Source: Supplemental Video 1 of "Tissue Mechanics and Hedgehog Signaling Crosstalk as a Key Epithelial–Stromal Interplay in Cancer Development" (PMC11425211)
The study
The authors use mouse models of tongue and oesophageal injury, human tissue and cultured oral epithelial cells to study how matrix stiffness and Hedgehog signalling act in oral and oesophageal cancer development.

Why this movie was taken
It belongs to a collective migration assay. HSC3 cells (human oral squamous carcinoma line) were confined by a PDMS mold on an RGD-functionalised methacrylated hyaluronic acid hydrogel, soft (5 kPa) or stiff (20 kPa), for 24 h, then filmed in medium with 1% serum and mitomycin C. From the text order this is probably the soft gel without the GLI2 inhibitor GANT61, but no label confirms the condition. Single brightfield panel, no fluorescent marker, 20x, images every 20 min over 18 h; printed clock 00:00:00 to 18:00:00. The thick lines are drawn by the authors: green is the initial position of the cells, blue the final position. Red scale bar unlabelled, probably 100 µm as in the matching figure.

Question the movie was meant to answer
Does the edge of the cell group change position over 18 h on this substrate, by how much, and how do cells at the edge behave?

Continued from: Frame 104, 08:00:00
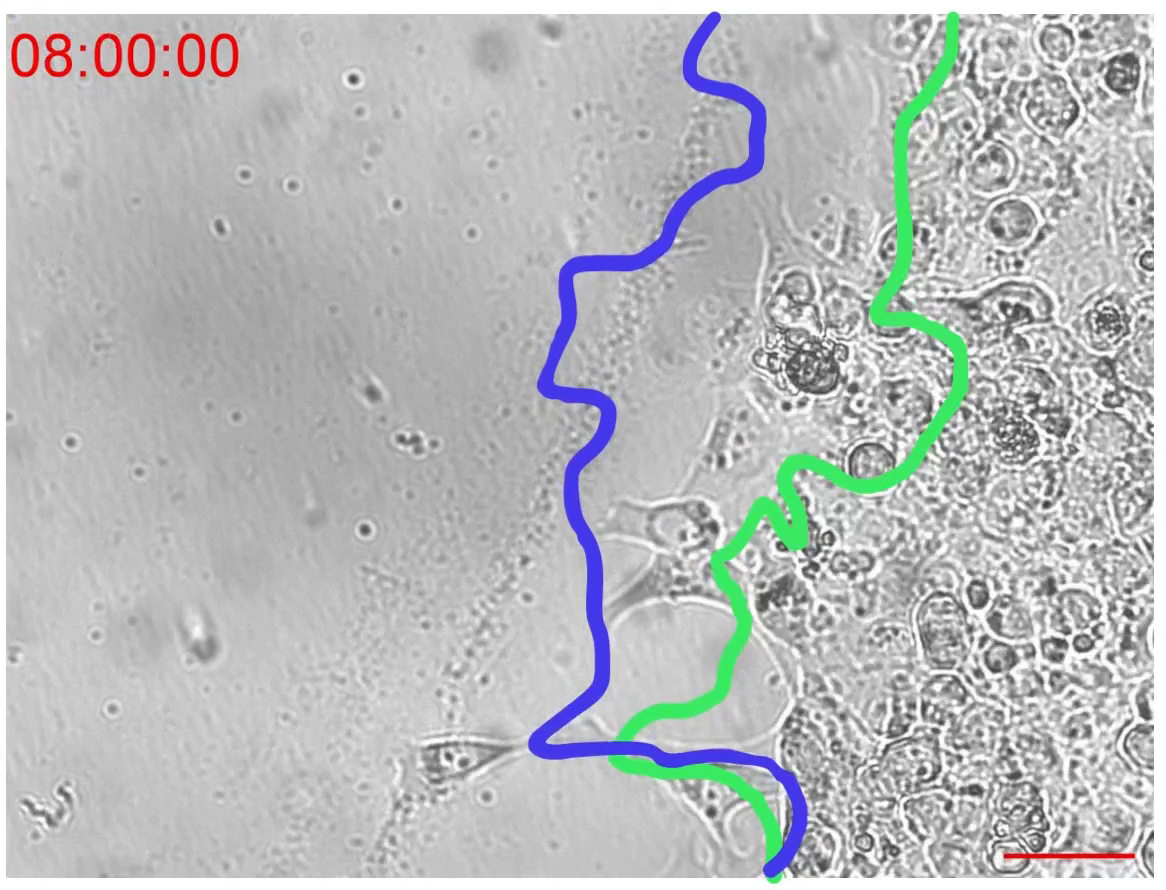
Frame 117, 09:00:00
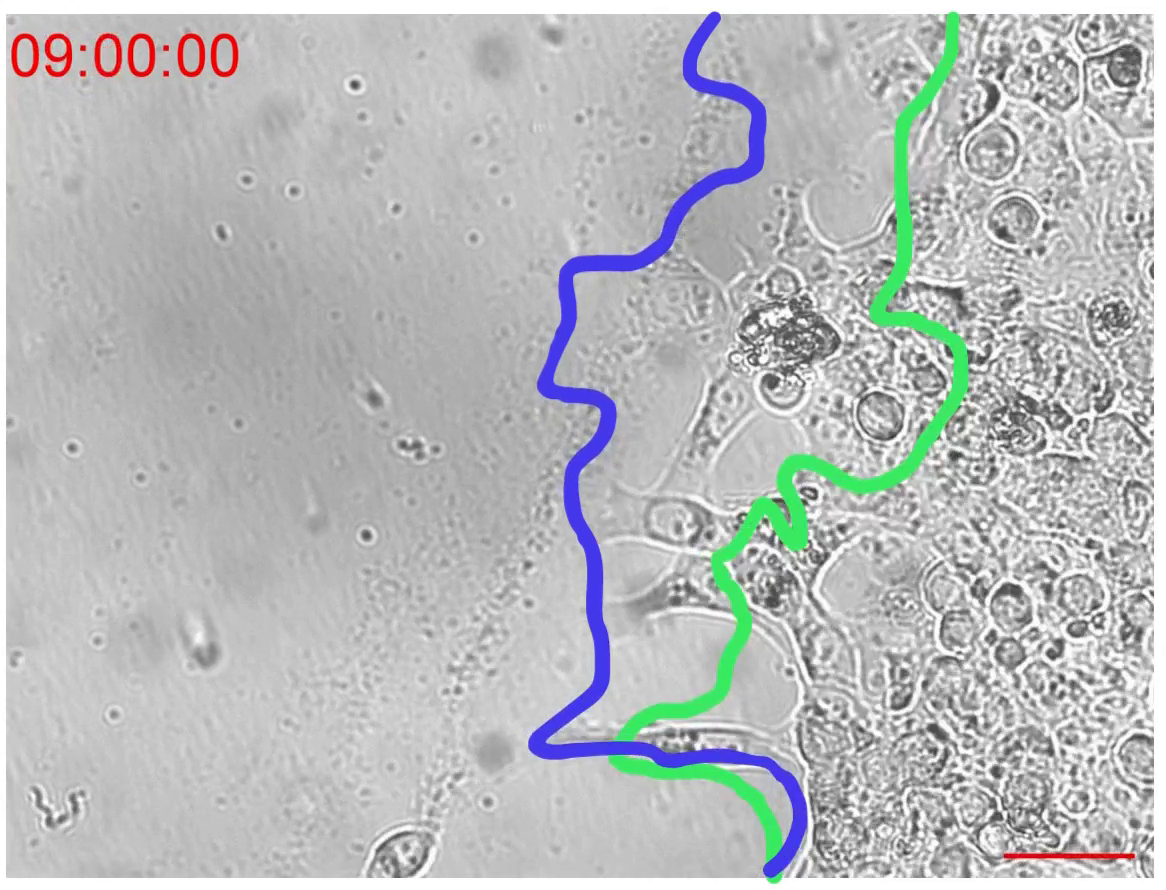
The sheet is being pulled apart as its edge advances. Behind the pointed protrusion, a small clear gap opens by 08:20 and widens through 09:00, leaving a narrow cellular strand between it and the deepening arc. Outward traction has probably exceeded the strength of local cell-cell junctions, perhaps where debris beside the gap marks the recent death. The gap looks like bare gel, but a very thin lamella could look similar. Another smooth-edged opening forms between the protrusion and the bay, and a concave margin appears along the upper edge.

The leader appears to break away: its tail is stretched back to the sheet at 08:20 but no longer visible at 08:40, and the cell then shortens into an oval as it moves further off. This suggests tether release. Behind it, another cell stretches into a thin spindle at the low projection, while the lowest margin retracts, confirming its gain was temporary.

Bay lamellae near the final outline, and the dying clump shifts outward, probably carried passively.

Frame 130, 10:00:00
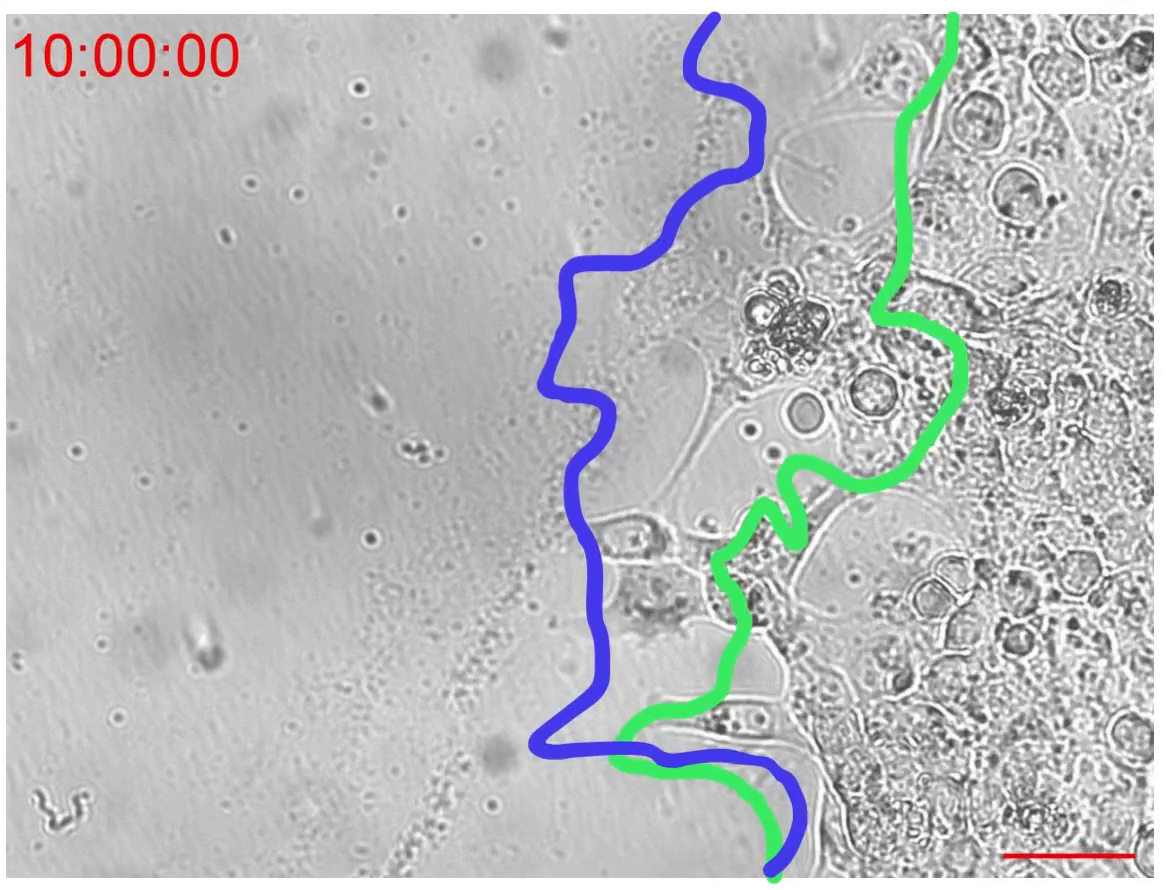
The sheet is breaking into thin cords around growing openings while its front still advances. The gap behind the pointed protrusion expands, fastest between 09:20 and 09:40, and cells on its inner border cluster as smooth spheres, as if they lost adhesion and recoiled. Outward pull against weakened junctions still explains this best, although recoil and cell death could open gaps without it.

The opening beside the bay also grows, leaving a thin strand to the protrusion, and the concave margin on the upper edge becomes a rounded window crossed by fine branched processes, probably retraction fibres or new protrusions. The protrusion's upper cell reaches the final outline, while its lower cell broadens and ruffles. The deep arc now shrinks, so spreading there has overtaken the inward pull.

The detached leader leaves the view by 09:20, so single-cell escape is real but would not count toward the outlined advance. Its would-be successor shortens toward the sheet. The dying clump blebs again, and a clear vesicle from its side drifts into the opening.

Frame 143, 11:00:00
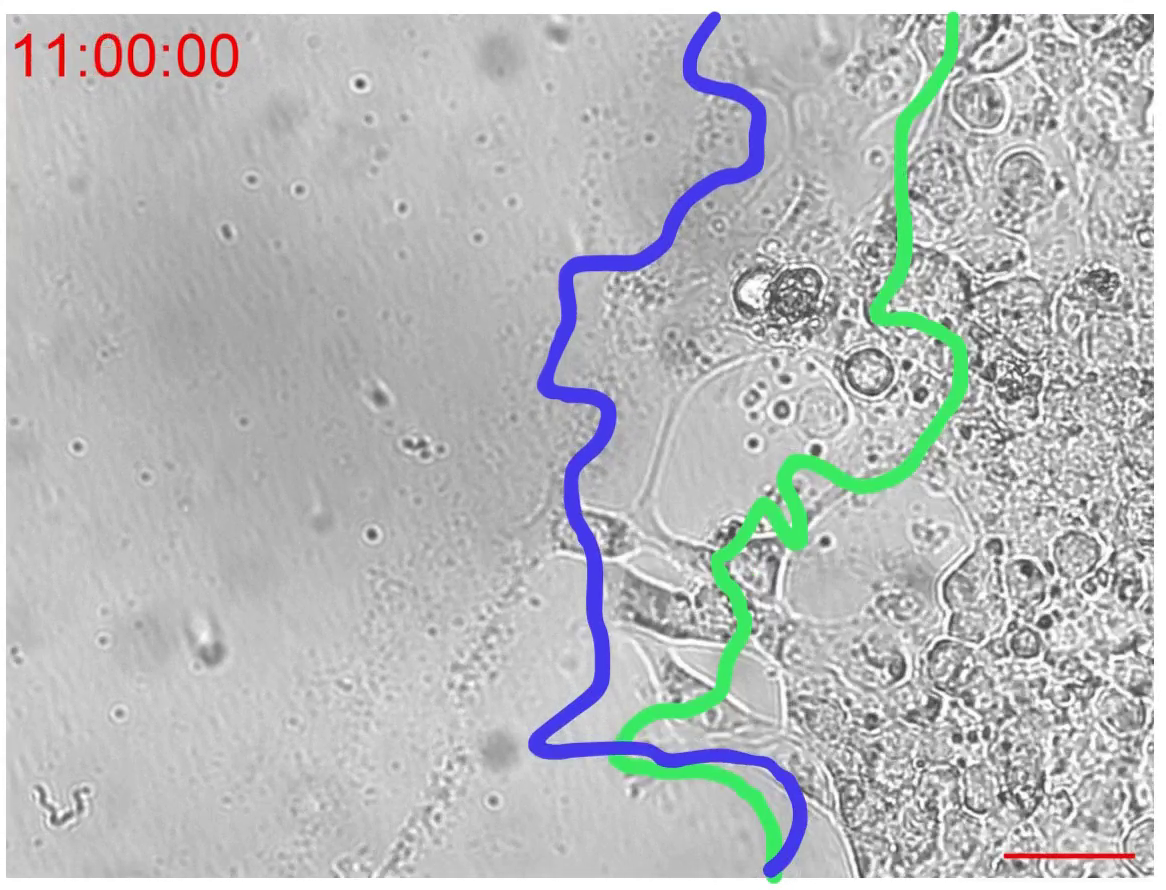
The front and the holes behind it are now remodelling together. Between the bay and the protrusion, the thin strand moves outward, so the inner opening enlarges while the outer one disappears, probably covered by lamella. The strand therefore behaves as a movable cell border rather than a fixed tether. The protrusion's upper cell pulls its body across the final outline and its lower cell becomes elongated and angular, consistent with sustained traction.

The leader's would-be successor abandons escape, turning up toward the protrusion and sending thin processes across the arc. The upper-edge window loses its rim and branches after 10:20; a thin lamella may have closed it, though collapse of its outer rim is possible.

Behind the protrusion, the gap widens inward and its smooth spheres merge into a scalloped border, as if they regained contact. The dying clump's drifting vesicle becomes a pale ghost between 10:20 and 10:40, suggesting membrane rupture. The lowest margin retracts further. The cells that can be followed deeper in the sheet drift along the edge more than toward it, so the interior is moving but not simply feeding the front.

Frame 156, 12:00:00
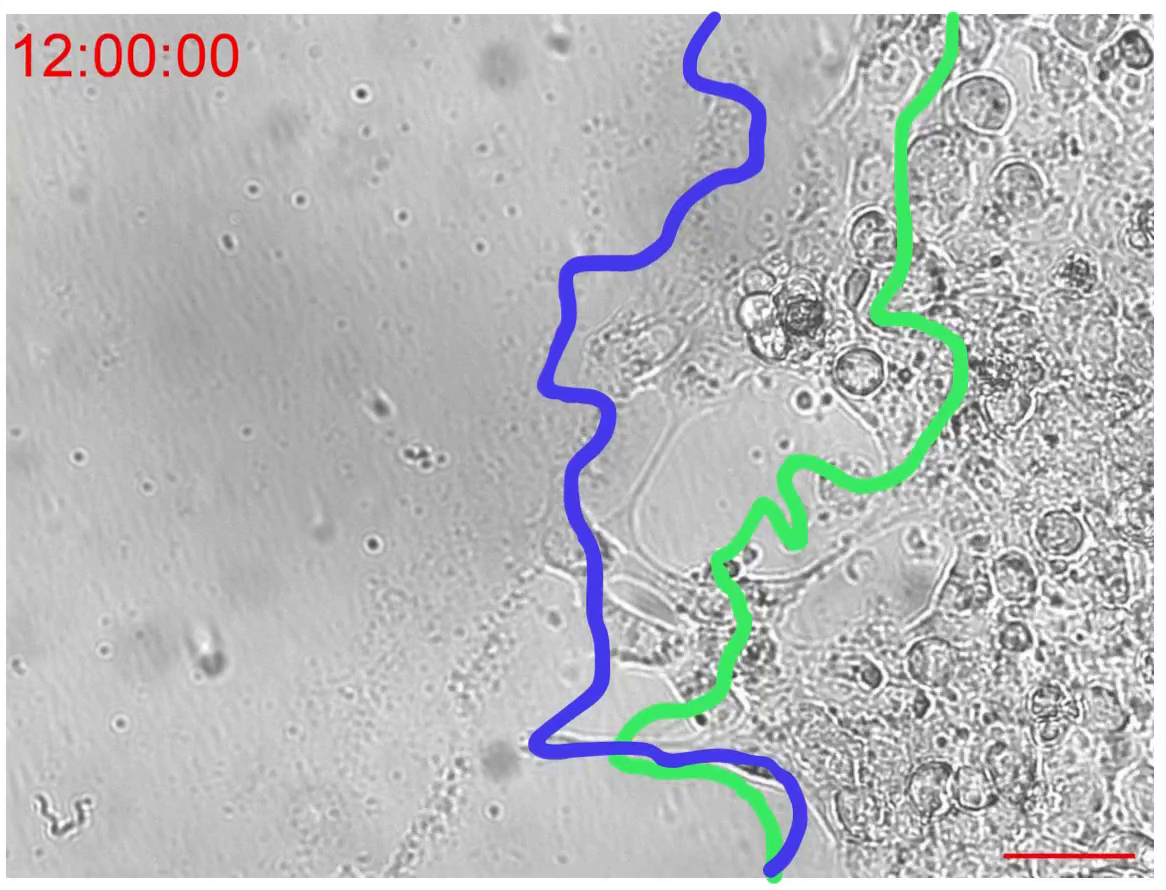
The sheet begins to repair one of its tears. The gap behind the pointed protrusion shrinks to a narrow oval as cytoplasm spreads in from its upper and lower borders, mostly after 11:20. Low-contrast borders suggest lamellae crawling in, although contractile closure could contribute. The opening nearer the bay instead extends inward, while its outer strand shifts further forward, so closure and tearing continue side by side.

At the low projection, a new spindle-shaped cell appears by 11:40 with a long, thin process reaching the tip of the final outline. The departed leader is therefore not needed to explain that tip. The lowest margin also moves outward again.

A bay cell flattens just behind the final outline, exposing its nuclear region, consistent with adhesion to the gel. Bodies in the protrusion become thinner and less distinct, suggesting flattening or partial withdrawal. The dying clump grows more clear blebs without visible clearance by neighbours.

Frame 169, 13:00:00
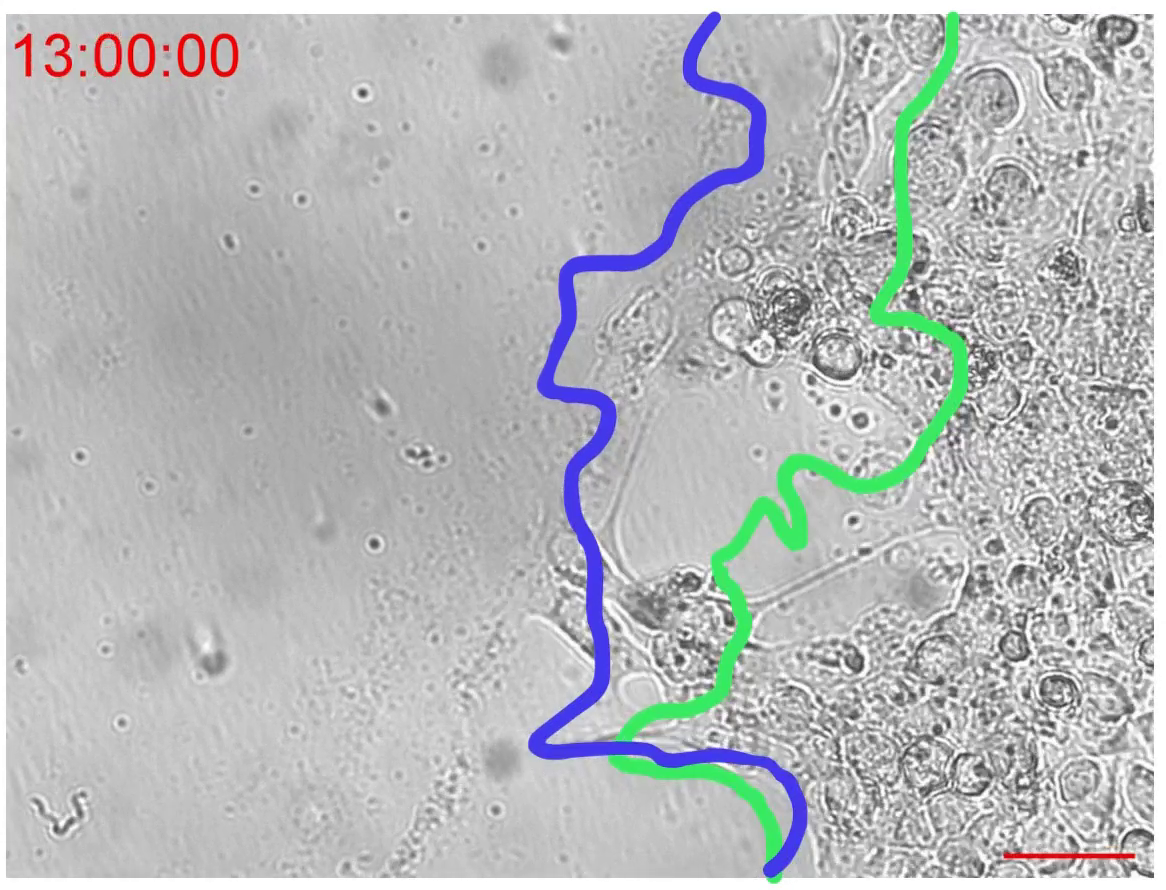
The attempted repair stalls. The gap behind the protrusion narrows a little along its lower border, where granular cytoplasm spreads in, but it stays open at its inner end. The tissue above it, meanwhile, thins into a taut, straight cord between the gap and the bay opening. Tension along a narrow bridge, with cytoplasm drawn toward its ends, probably explains this better than simple crawling closure.

At the protrusion, thin bodies give way, mostly after 12:20, to a dense granular mass near its base, while a fan-like border spreads below it into the arc. Cells there probably contract at the rear as the front keeps its grip on the gel.

The bay's flattened cell elongates along the edge, and its strand shifts slightly outward. The low spindle's long process is no longer clear, suggesting retraction, though the drawn line partly hides it. A clear vesicle now lies apart from the dying clump, probably a shed bleb.

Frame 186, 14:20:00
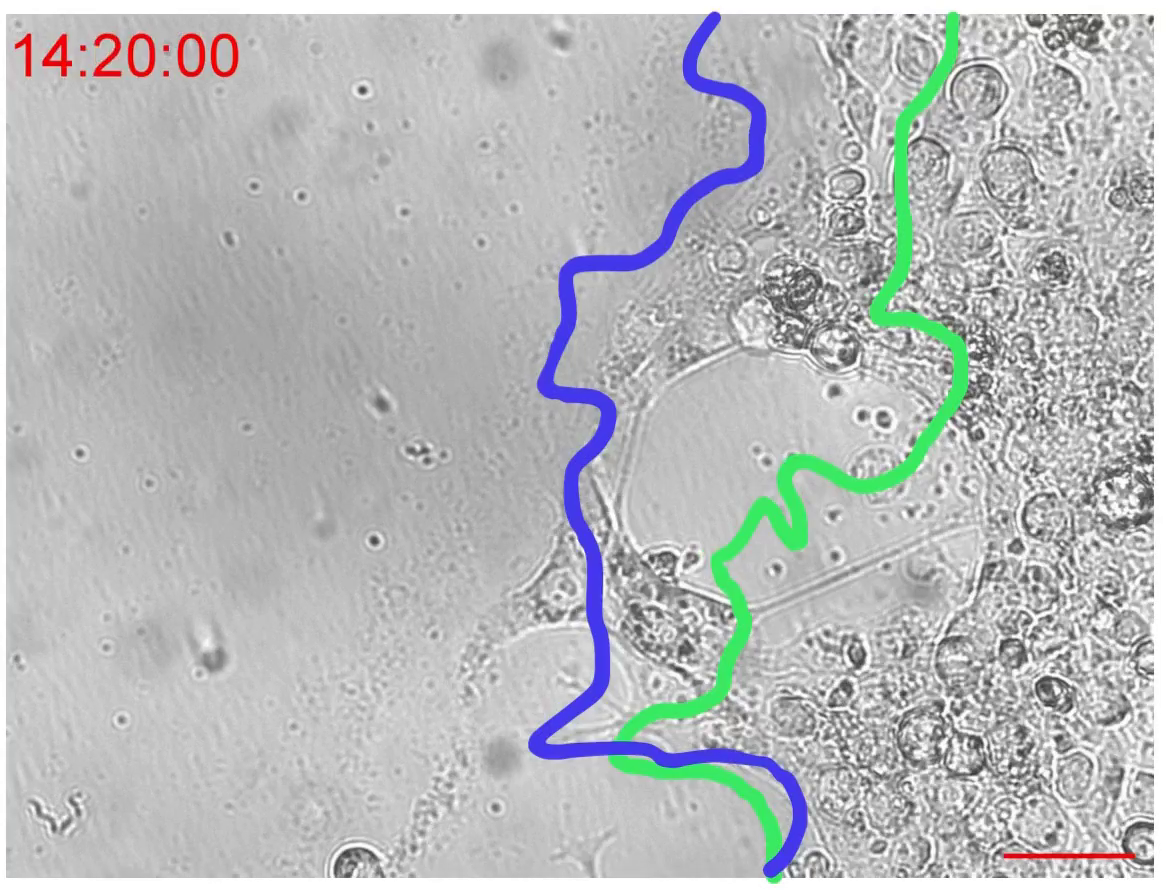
The attempted repair gives way to further tearing. The bay opening expands inward until it nearly joins the gap behind the protrusion, with only the taut cord between them. The cord lengthens as its inner anchor draws back, which supports tension along a bridge. Between 13:40 and 14:00 the opening's outer rim rounds into a smooth arch, and the flattened bay cell is compressed into a thin granular band. Contractile actomyosin along the free border probably explains this, though rear retraction of the edge cells would look similar.

At the protrusion, a cell spreads into a triangular body beyond the final outline, above a smooth concave edge that suggests pulling between adhesions. That ground must be lost later or left out of the outline. The dense mass behind it elongates, perhaps as these cells respread.

Another cell probably dies beside the upper edge: rounded and whole at 13:00, it is a small body with clear vesicles by 13:20 and loose vesicles by 14:00. A smooth round cell beside the older clump also becomes vesicular, but stays whole. By 14:20 an isolated round cell enters the free space from below; whether it is the departed leader cannot be told.

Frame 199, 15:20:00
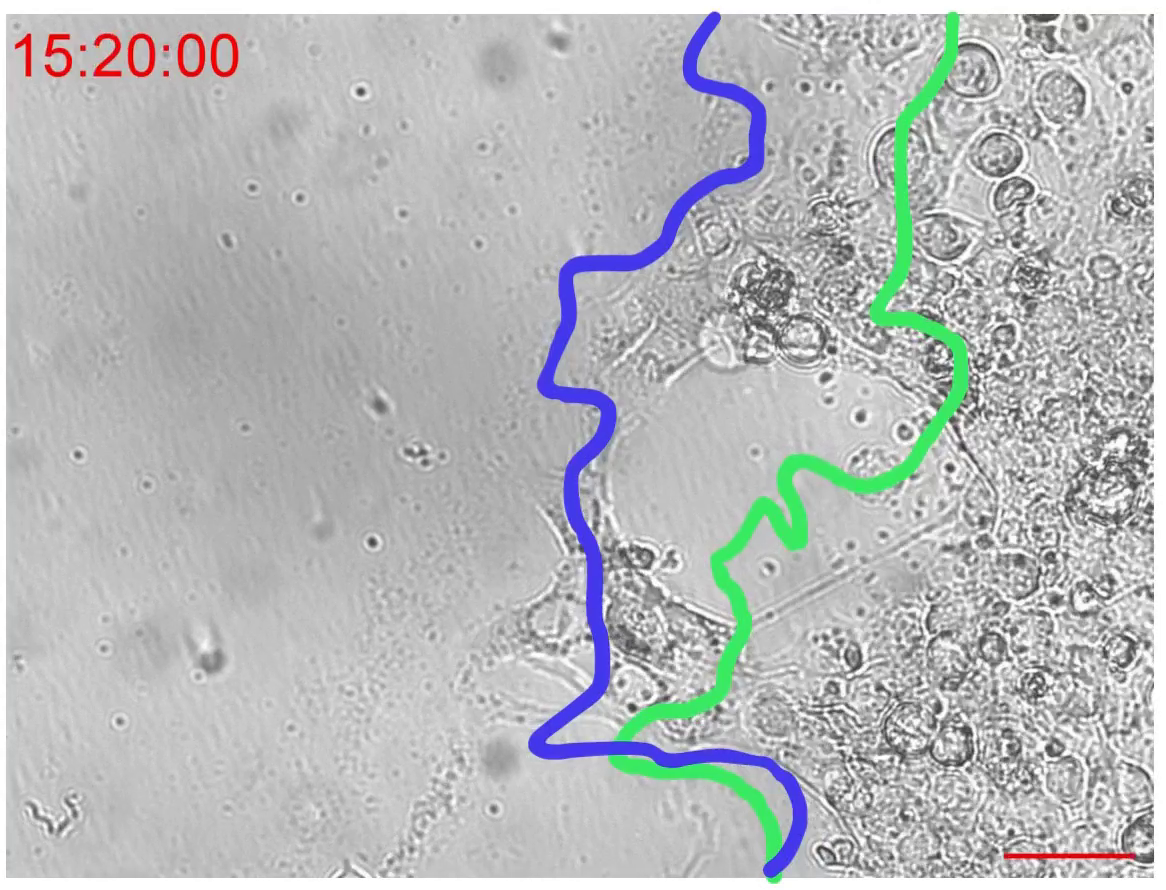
The sheet now spreads back into the inner side of its tears. By 14:40 the smooth inner border behind the cord breaks up, and by 15:00 cytoplasm with fine granules covers part of both openings, hiding the cord's inner anchor. The cord stays straight, so it is probably still under tension. Low, uneven borders fit lamellae crawling over gel better than a purse-string, although the dark, taut strand formed along the upper inner border by 14:40 could be a contractile edge or a stretched cell process. Since the earlier repair stalled, this gain may not last.

The bay opening's outer rim shifts slightly outward, so the front is still pulling away. At the protrusion, ribbed sheets replace the smooth concave edge by 15:00, consistent with renewed protrusion between its adhesions, and a compact cell body appears just behind.

Behind the original upper edge, a clear wedge opens between neighbours by 14:40 and enlarges by 15:20, when a second cell beside it has rounded up. Loss of gel adhesion there may be separating the cells. The dying clump moves outward with its round neighbour, probably carried passively.

